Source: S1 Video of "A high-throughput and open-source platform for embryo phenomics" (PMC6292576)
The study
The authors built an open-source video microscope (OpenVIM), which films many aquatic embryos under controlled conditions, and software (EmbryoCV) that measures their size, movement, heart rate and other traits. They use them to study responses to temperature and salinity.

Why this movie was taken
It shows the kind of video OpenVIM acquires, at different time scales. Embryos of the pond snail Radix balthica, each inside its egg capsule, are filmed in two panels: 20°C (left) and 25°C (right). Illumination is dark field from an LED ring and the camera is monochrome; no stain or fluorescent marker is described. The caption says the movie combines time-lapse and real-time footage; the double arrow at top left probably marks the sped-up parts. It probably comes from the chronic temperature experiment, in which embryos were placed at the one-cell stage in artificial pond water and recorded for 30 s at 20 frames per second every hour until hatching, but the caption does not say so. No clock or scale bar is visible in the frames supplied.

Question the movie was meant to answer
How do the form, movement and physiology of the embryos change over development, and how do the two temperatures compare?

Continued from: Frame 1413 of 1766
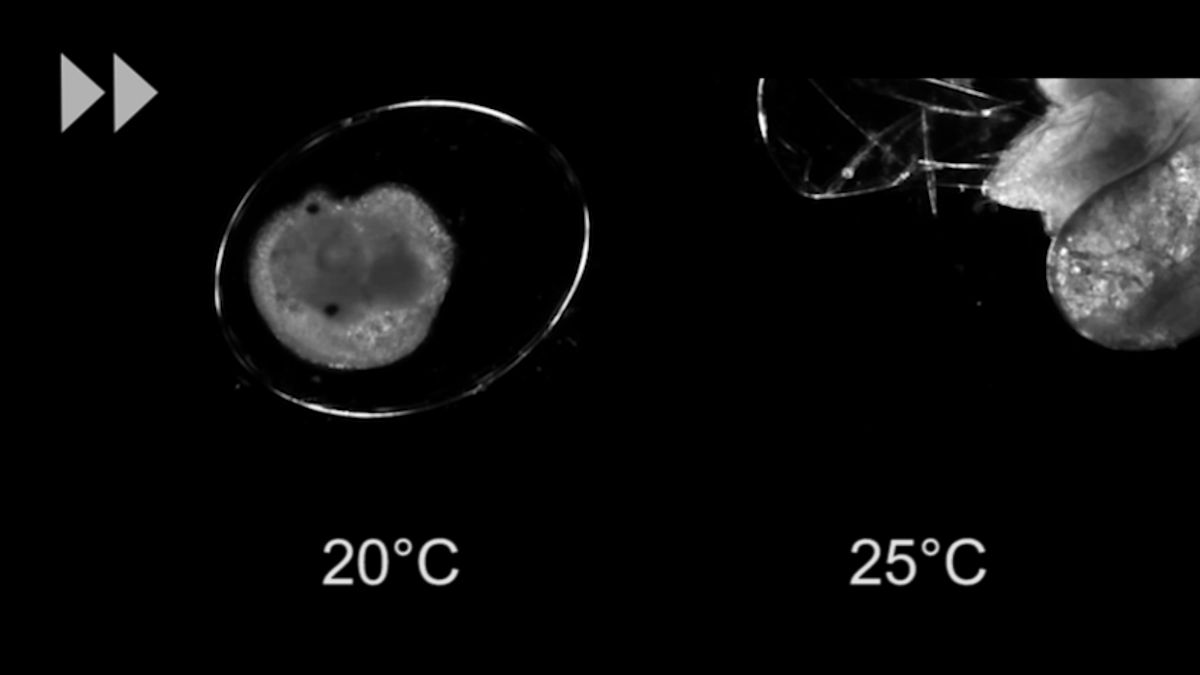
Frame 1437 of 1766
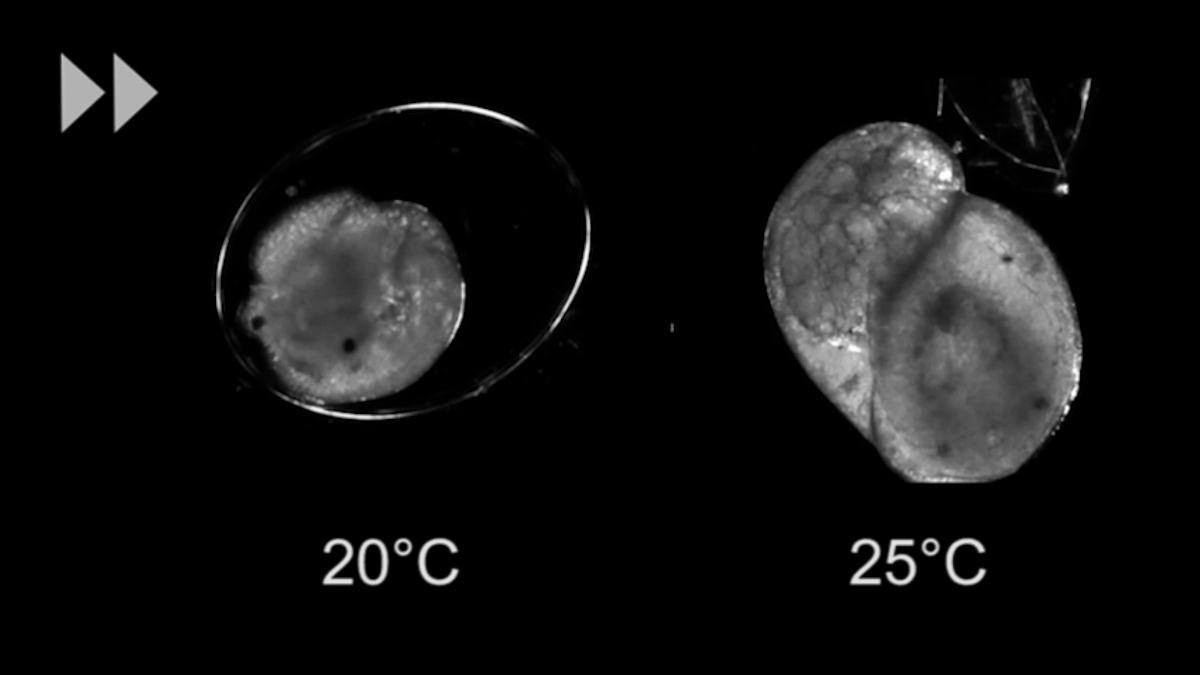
The hatched 25°C snail now lives as a free juvenile, roaming instead of only folding and unfolding its body. It almost leaves the field past one edge, reappears at the opposite edge and finally lies nearly whole beside the capsule remains. It probably crawls on a muscular, ciliated foot, but these are positions in separate images, so the gait is not seen and water flow could also carry so small an animal. Its upper coil is packed with closely fitting lobules, strong support for a digestive gland, which in pond snails processes both stored albumen and the first grazed food. The smooth oval beside it carries several dark spots, so eyes and mantle pigment are hard to tell apart in this pose.

The 20°C embryo stays in its capsule but is catching up in form. In one side view its head-foot tapers to a point and swings clear of an egg-shaped dome, the posture its counterpart showed well before hatching. It then folds back into a rounded shape, which suggests growing muscular control. It still has spare fluid, so hatching does not look imminent.

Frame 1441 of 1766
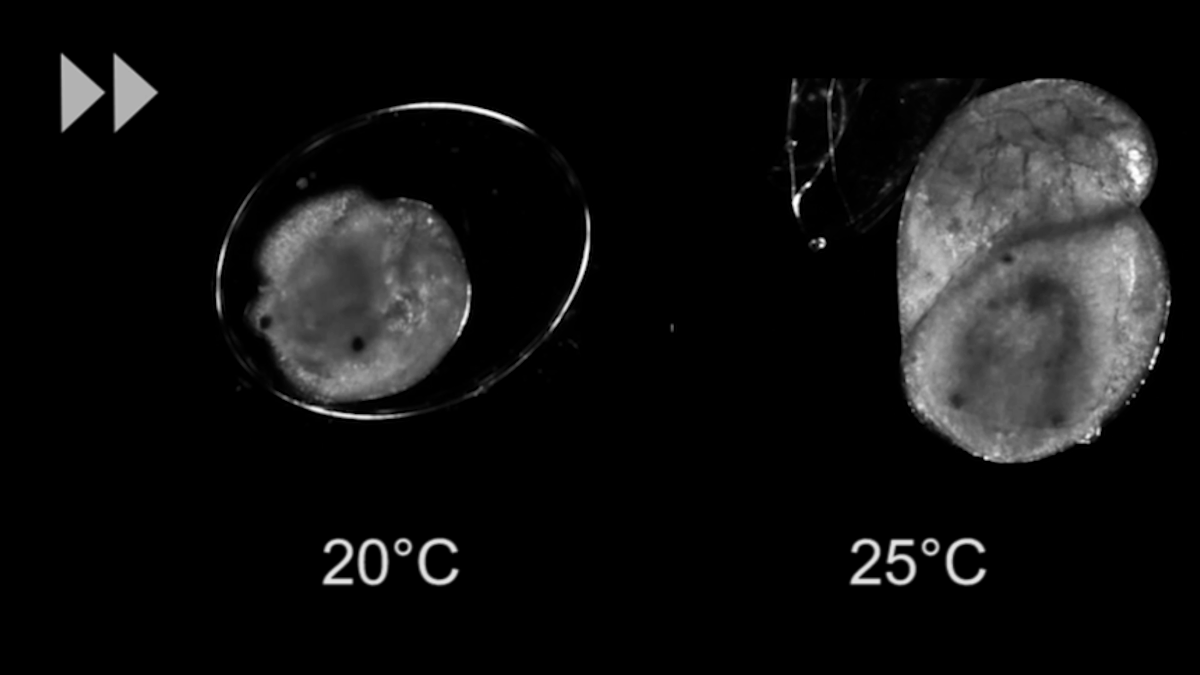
The hatched 25°C snail turns almost as a unit, as a juvenile crawling on its foot would. The groove between its head-foot and visceral mass and a pair of blurred dark spots all swing by about a third of a right angle. Because the spots keep their spacing on the smooth oval, they are probably the eyes seen through the head-foot, its sole toward the camera. The snail and the capsule remains shift in opposite directions, so this is not just a moved view; a push or local water flow could have displaced the light wreckage. Dark branching seams now stand out in the visceral mass, most likely digestive gland lobes seen at a new angle.

One sharp dark spot stays fixed while the body turns, so it is probably a speck in the optics, and my earlier counts of mantle pigment may have been too high.

The 20°C embryo keeps its pose and barely shifts, probably because this panel still shows the same moment of the time-lapse, so nothing can be said about its tumbling here.

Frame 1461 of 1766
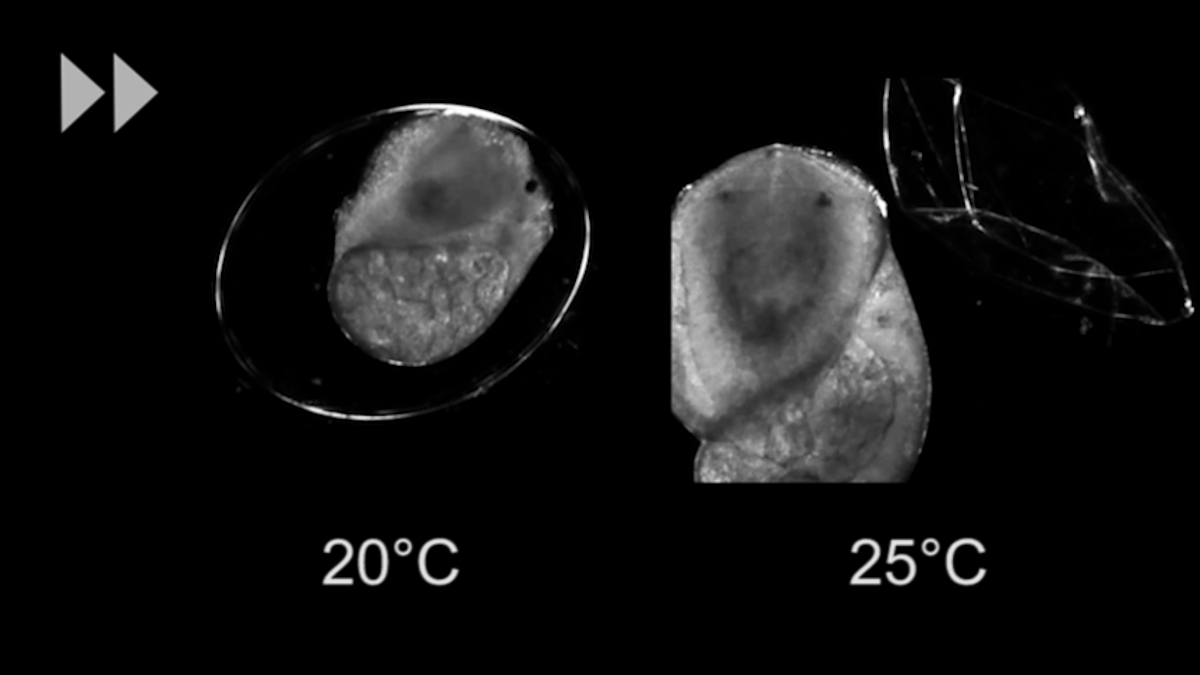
The hatched 25°C juvenile is ranging freely, as expected if it is crawling to explore and graze, though water flow could still contribute. It leaves almost entirely, with only a lobulated edge of visceral mass in view, then returns at the opposite side and ends on the far side of the capsule remains. The empty capsule is turned and carried about too, so the snail probably jostles or drags it. Its head-foot presents a broad oval that lengthens and rounds, probably the muscular sole, with paired eyes near the front margin. The sharp fixed spot stayed put as the body slid beneath it, confirming an optical speck.

The 20°C embryo bends hard: its head-foot swings away from the dome across a deep notch, then folds in, and by later images it faces the opposite way in the capsule. That strengthens the case for muscle joining ciliary drive. Its dome is now tightly packed with lobules, like its counterpart's probable digestive gland, but spare fluid remains and it has not hatched.

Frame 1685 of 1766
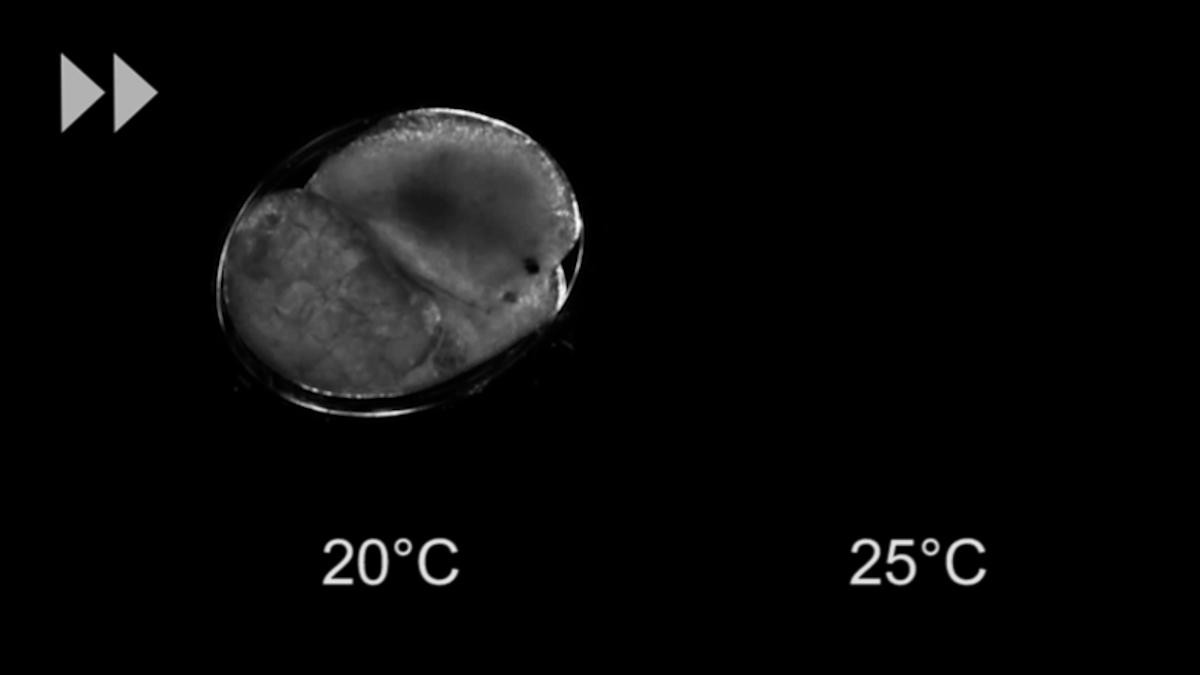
The 20°C embryo has converted most of its spare space into snail, arriving late at the crowded stage its counterpart reached before hatching. Early on, its head-foot stretches far from the dome across deep notches and the whole animal swings end over end around the capsule, showing strong muscular bending. Then the body enlarges until it nearly fills a capsule that has not grown, and head-foot and dome each stay at their own end. It still rolls about its long axis, because side views alternate with views of the coiled spire. The tight fit has probably stopped end-over-end tumbling, leaving a roll that creeping along the wall on the foot could drive.

Its dome has widened by about a quarter, and its lobules look larger and less bright, as expected if the digestive gland is growing and using stored albumen. A dark, pale-edged pocket appears repeatedly between dome and mantle edge, possibly the heart or mantle cavity, but these separate images cannot show a beat. A notch beside the eye closes as the head-foot spreads against the wall.

The 25°C juvenile comes back into view briefly and then leaves, and soon its panel goes completely blank, so its recording has probably ended.

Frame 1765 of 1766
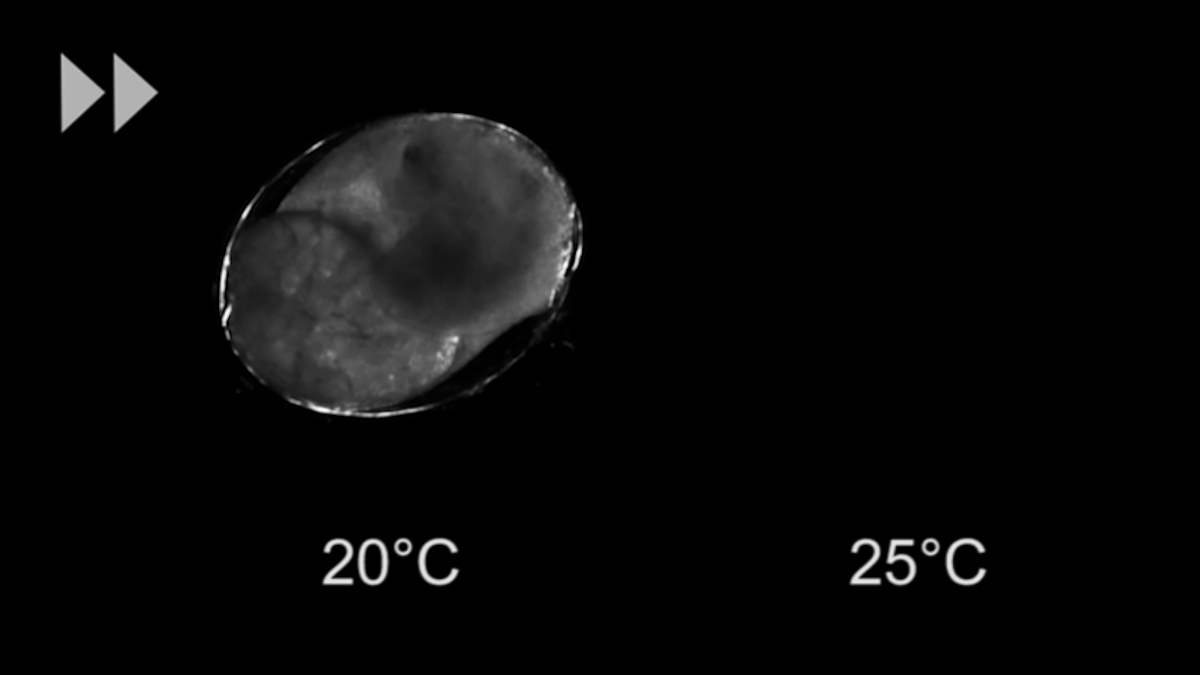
The 20°C embryo keeps turning inside its crowded capsule, mostly rolling around its own long axis. Its visceral dome stays at one end and its head-foot at the other, while side, spire and probable foot-sole views come round twice in similar order, so the tight fit restricts the direction of turning but has not stopped it. The foot probably creeps along the capsule wall with muscle and cilia, since its tip tapers to a point in one view and spreads broadly in others. In *Radix balthica*, late embryos normally switch from ciliary spinning to crawling on the foot (PMC6262742), which fits this change from free tumbling.

The spire views show the coil beside a dark pocket rimmed by granular tissue near the mantle edge. Its recurrence marks a real structure, perhaps the mantle cavity or its opening. The heart remains possible, since the 25°C snail's heart beat close to its own mantle edge.

The snail almost fills an intact capsule, but hatching is not seen by this near-final frame. It thus reached the main stages later than the 25°C embryo, although one animal per temperature cannot establish how much temperature contributed.

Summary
Each snail embryo turns a fixed volume of capsule fluid into its own body. Cilia probably move it first, then muscle joins in. The frames carry no clock, and time-lapse is mixed with real time, so frame numbers give order rather than age.

Both embryos begin as smooth eggs (frame 1) and pass through two and four cells, the 25°C one first. The 25°C embryo is probably a trochophore by frame 225, turns under its own power by 469, has a head-foot and visceral dome by 693, and shows eyes and probable bending by 933. Its heart beats visibly in the real-time clip between 1109 and 1381, when it packs its capsule. The capsule margin loosens just before 1413, when the snail has hatched; it then roams outside, probably crawling, until it leaves the record.

The 20°C embryo starts to turn soon after frame 469, is probably a trochophore by 693, deeply cleft by 1021 and eyed by 1109. It tumbles in spare fluid while its counterpart hatches, then almost fills its capsule. At frame 1765 it is still rolling and unhatched.

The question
The movie answers partly. It shows form and movement clearly: cleaving egg, compact ball, notched larva, eyed snail with a probable digestive gland, with drifting and rotation later joined by bending. If the panels are synchronised, the 25°C embryo leads from the first cleavage. Leaving out the real-time clips and assuming evenly spaced time-lapse images, it goes from two cells to hatching in at most about 70% of the time its counterpart takes, and reaches paired eyes in about three quarters. The late 20°C embryo (1765) resembles the 25°C embryo before hatching (1385), so the sequence is similar but delayed.

Physiology is answered only in part. The 25°C heart beats about 18 times in one clip, once per 15 frames, but the playback rate is not known, so beats per minute cannot be given. No equally clear beat could be isolated in the rolling 20°C embryo, so heart rates cannot be compared. One animal per temperature cannot separate temperature from individual variation. In other *Radix balthica* embryos, warmth advanced the onset of both heart function and crawling (PMC10323248).

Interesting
1. Movement may be delayed in the cold more than form. Both embryos start to move at a similar size, about 50 to 60 units wide, but on the same time-lapse count the 25°C embryo does so in only about half the time from two cells, against three quarters for eyes. The 20°C embryo's first excursions are also shorter. Confidence is low, with one animal each and visits between images unseen. First rotation could be timed in many embryos, with cilia filmed at high speed.

2. Turning persists in a crowded capsule. The 20°C embryo stops tumbling end over end but still rolls around its long axis by frame 1765, perhaps stirring the last fluid to bring oxygen inward. The turning is fairly certain; its drive and purpose are not. Oxygen could be varied, cilia or muscle blocked, and capsule oxygen measured.

3. The embryo fills a capsule that does not visibly enlarge, and the 25°C capsule margin shows loose strands before it is found crumpled. Crowding may prepare hatching without triggering it, because both embryos spend time crowded but intact. Confidence is moderate for crowding and low for the trigger. Continuous filming of hatching, with fluid removed or the radula impaired, would separate crowding, rasping and pushing.

